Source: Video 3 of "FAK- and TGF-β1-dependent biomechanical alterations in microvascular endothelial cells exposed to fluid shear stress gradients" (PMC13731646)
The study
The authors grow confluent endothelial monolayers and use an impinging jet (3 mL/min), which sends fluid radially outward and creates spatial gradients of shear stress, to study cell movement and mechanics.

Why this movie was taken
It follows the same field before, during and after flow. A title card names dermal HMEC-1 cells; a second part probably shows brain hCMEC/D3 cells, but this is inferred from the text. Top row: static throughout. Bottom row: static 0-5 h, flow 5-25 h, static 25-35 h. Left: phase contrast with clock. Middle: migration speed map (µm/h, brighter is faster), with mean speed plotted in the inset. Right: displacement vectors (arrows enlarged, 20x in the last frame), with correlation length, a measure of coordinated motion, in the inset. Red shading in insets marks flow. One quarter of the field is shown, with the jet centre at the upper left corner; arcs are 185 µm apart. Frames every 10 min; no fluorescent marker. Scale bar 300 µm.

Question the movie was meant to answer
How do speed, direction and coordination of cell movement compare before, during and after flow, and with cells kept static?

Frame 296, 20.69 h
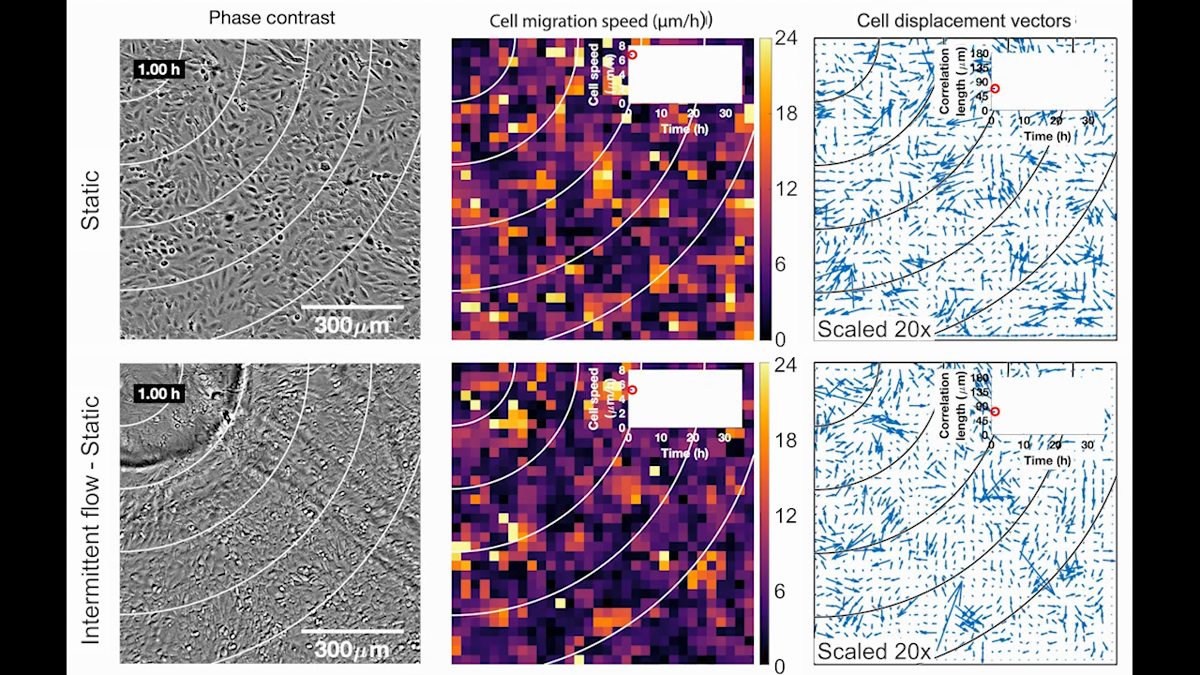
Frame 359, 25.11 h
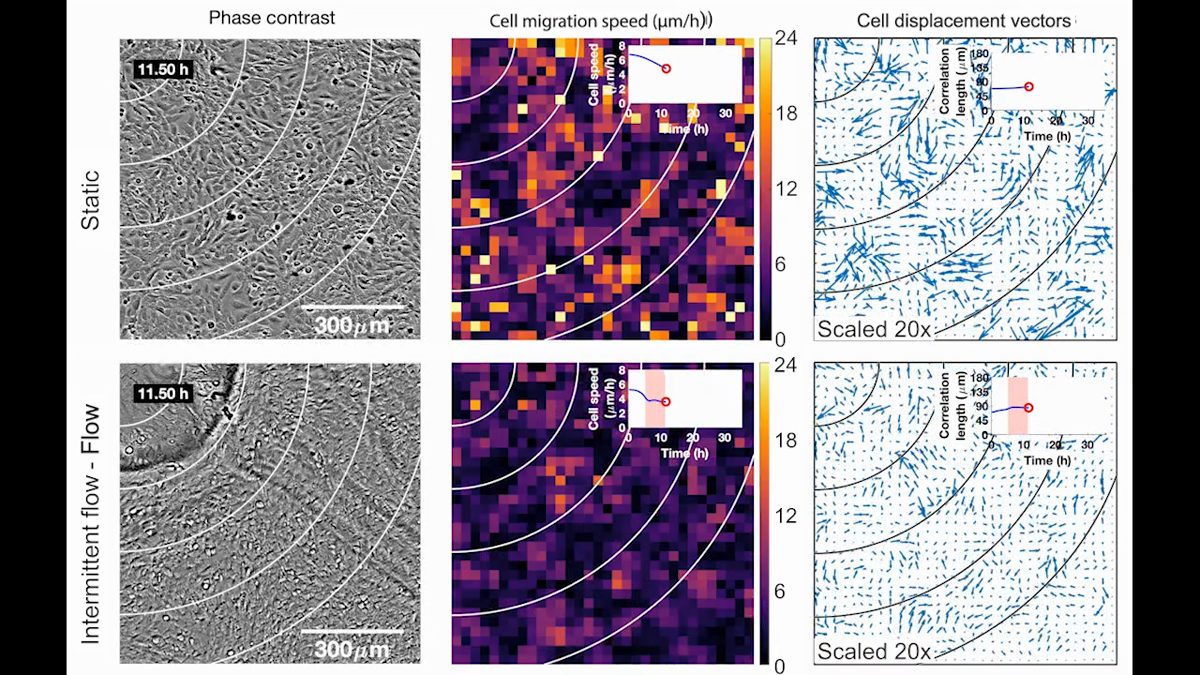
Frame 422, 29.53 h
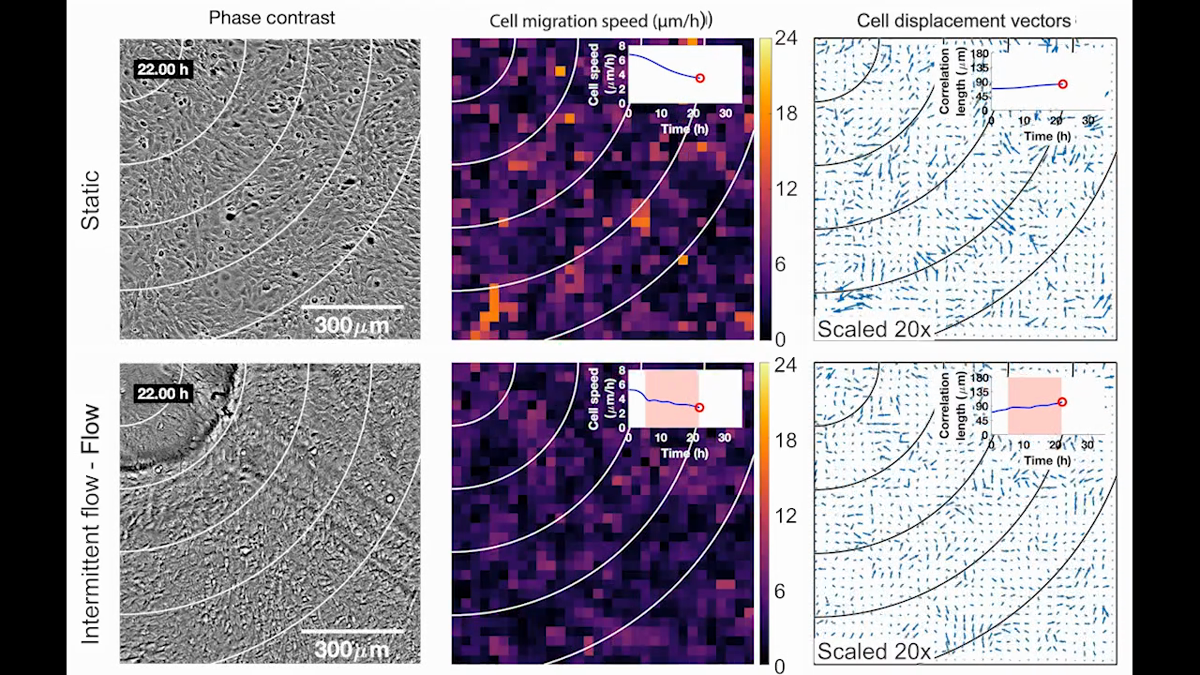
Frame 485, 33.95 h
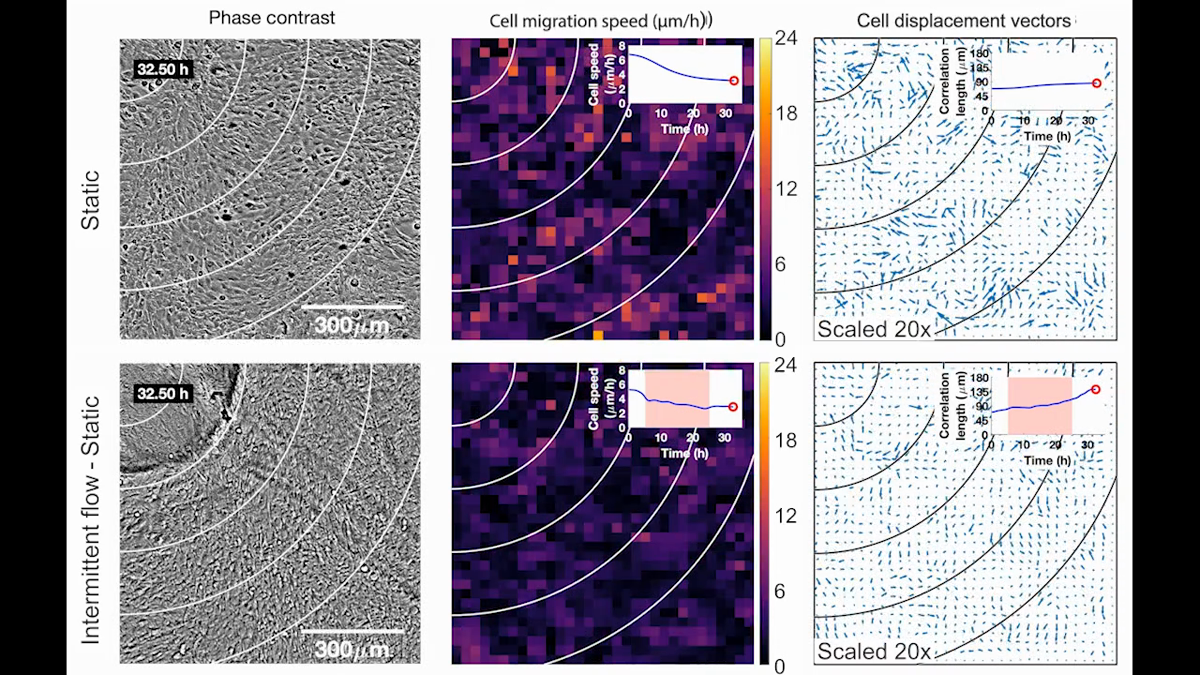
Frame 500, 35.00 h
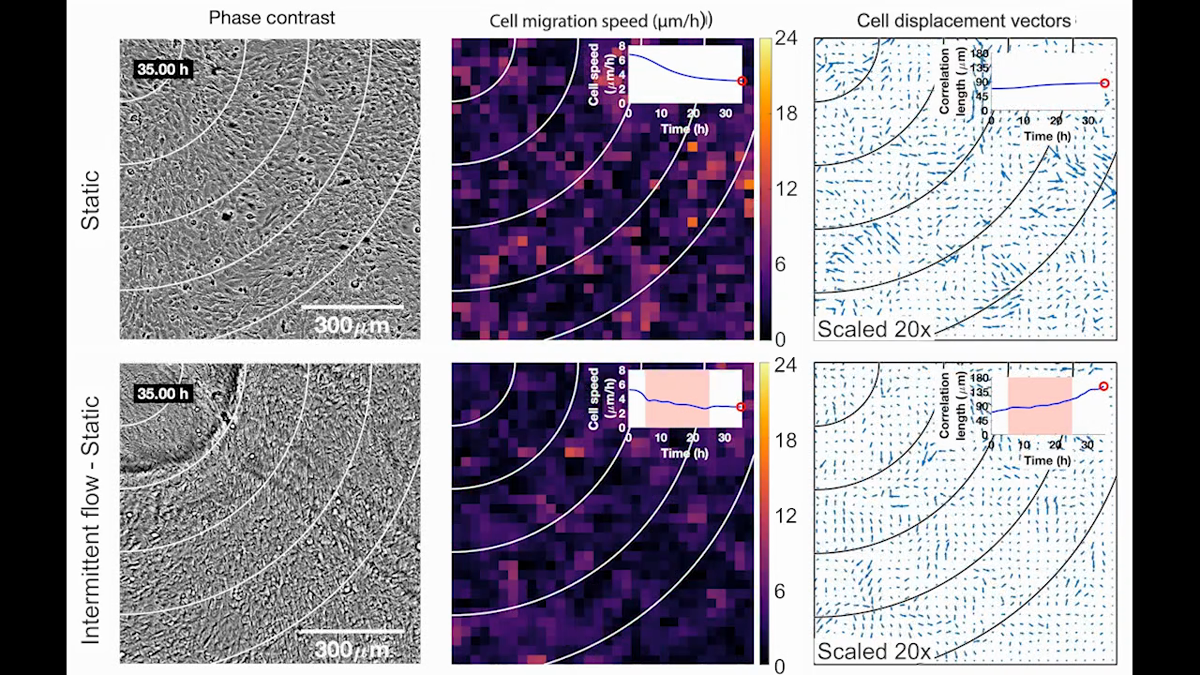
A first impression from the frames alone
Brain-cell coordination grows most after the stimulus is removed. Seen: correlation length goes from about 70 to 105 µm by 17 h of flow, then to about 155 µm mainly after flow stops, while the control stays near 90. Speed barely recovers. In dermal cells most of the gain comes during flow and then levels off. Inference: shear may start slow junctional or cytoskeletal strengthening while also perturbing motion, so that the effect appears once the load is gone; or a directed collective movement emerges at rest. About half of the late gain disappears when common motion is removed, so a shift of the preparation is a serious rival.

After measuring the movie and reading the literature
Brain-cell coordination keeps rising after flow stops
In one movie of brain-vessel cells, the plotted distance over which neighbours move together rose faster after flow stopped than during flow; the paper already plots this in three recordings, and whether stopping the flow causes it is untested.

No sheet was kept under flow to 35 h, so whether stopping flow causes the effect cannot be tested here. My own re-measurement supports the effect only marginally.

What is seen: in the one brain-cell field of this movie that received flow, the plotted correlation length goes from 72 µm to 112 µm when flow stops and 153 µm at the end; its static control reaches 87 µm. The rise is about 2.5 times faster after release. Yet only about half of it follows release, and it steepens from 17-20 h with flow still on. The dermal curve levels off, as stated.

Measuring motion again from the phase images, late flow against 25-34 h gives 56 to 92 µm with common motion removed (p=0.06) and 40 to 64 with affine motion removed (p=0.04); raw values are not significant (p=0.13). The static control rises about as much in that window. Only the last hours separate from it (56 to 106, p=0.034). The dermal raw value also rises late, mostly through common motion, so the cell-type contrast rests on the authors' curves (all). Landmarks stay nearly still, though the view jumps when flow is switched, so drift alone is unlikely.

Does it repeat? In 0 of 1 other brain-cell recordings with flow stopped (Video 4, soft gel) does the sheet exceed its control. In 1 of 1 recordings under continuous flow (Video 2) coordination rises without any release, then partly falls back by 20 h. The authors' 3 of 3 recordings are higher after flow than during it.

My reading is therefore modest: coordination grows slowly in flow-conditioned brain-cell sheets and continues after flow, on top of ageing of the sheet. Migration towards the jet does not explain the rise in this movie: beyond 450 µm, inward speed is no greater after release than in late flow, and a uniform vector fits better. The authors' map from one recording does show the strongest inward motion after flow, mostly nearer the jet, a zone I masked. Junctional, cytoskeletal or density mechanisms are untested.

The observation is in the source paper. Supplementary Fig. 3D plots about 82, 100 and 145 µm for the three phases, and the text calls it similar to dermal cells. The nearest other paper opened shows HUVEC polarity persisting at least an hour after flow. What is left is the timing within phases, which the authors plotted in the movie without comment in the passages I read.

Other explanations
1. Release-specific effect (load removed, strengthened sheet revealed). About 0.2. For: the plotted rate rises about 2.5-fold after 25 h; 3 of 3 authors' recordings are higher after flow; hCMEC/D3 strain energy falls back after flow. Against: steepening precedes release, Video 4 does not repeat it, Video 2 rises without it. Needs a continued-flow arm.
2. Ageing, crowding and slowing alone. About 0.15. For: static control shows a similar 25-34 h rise in my test, and Video 4 is no different from control. Against: control inset stays at 87 while the former-flow sheet reaches 153; 3 of 3 recordings above control.
3. Common motion, whether drift or true collective movement, counted by a measure with no described mean subtraction. About 0.15 as main cause. For: subtraction cuts the 30-34 h value from 168 to 106 (mean) or 68 (affine); uniform vector fits best; jumps at switches. Against: the relative rise remains after subtraction (56 to 106; 40 to 68) and landmarks hold still.
4. Image quality or PIV noise: below 0.05 as main cause; match scores are steady.

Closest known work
PMC13731646 (opened; the source): same cells, measure and rise, plotted in Supplementary Fig. 3D; left over is only the timing within phases. PMC3798183 (opened): HUVEC polarity against flow persists at least 1 h after flow stops; no collective measure and no further rise. PMC5543552 (opened by passage): stem-cell-derived brain endothelium moves less under shear; no correlation length or cessation result in the passages returned. PMC4895482 (not opened, abstract): flow-induced polarisation in zebrafish is reversible. PMC9164338 (not opened): hCMEC/D3 under laminar shear. No other paper with correlation length after cessation was found.

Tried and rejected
Stronger inward migration after release as the cause in this movie: came out against. Drift as the sole cause: not supported. Repeated frames: none in the flow phase panel. Replication in Video 4: no excess over control, although the same method sees the HMEC-1 raw rise under flow there (63 to 122; mean-subtracted only 36 to 49). My earlier raw Video 2 values of 283-420 µm are not used as sizes: they exceed the fitted range, and a second fit range gives 130, 248, 462, 294.

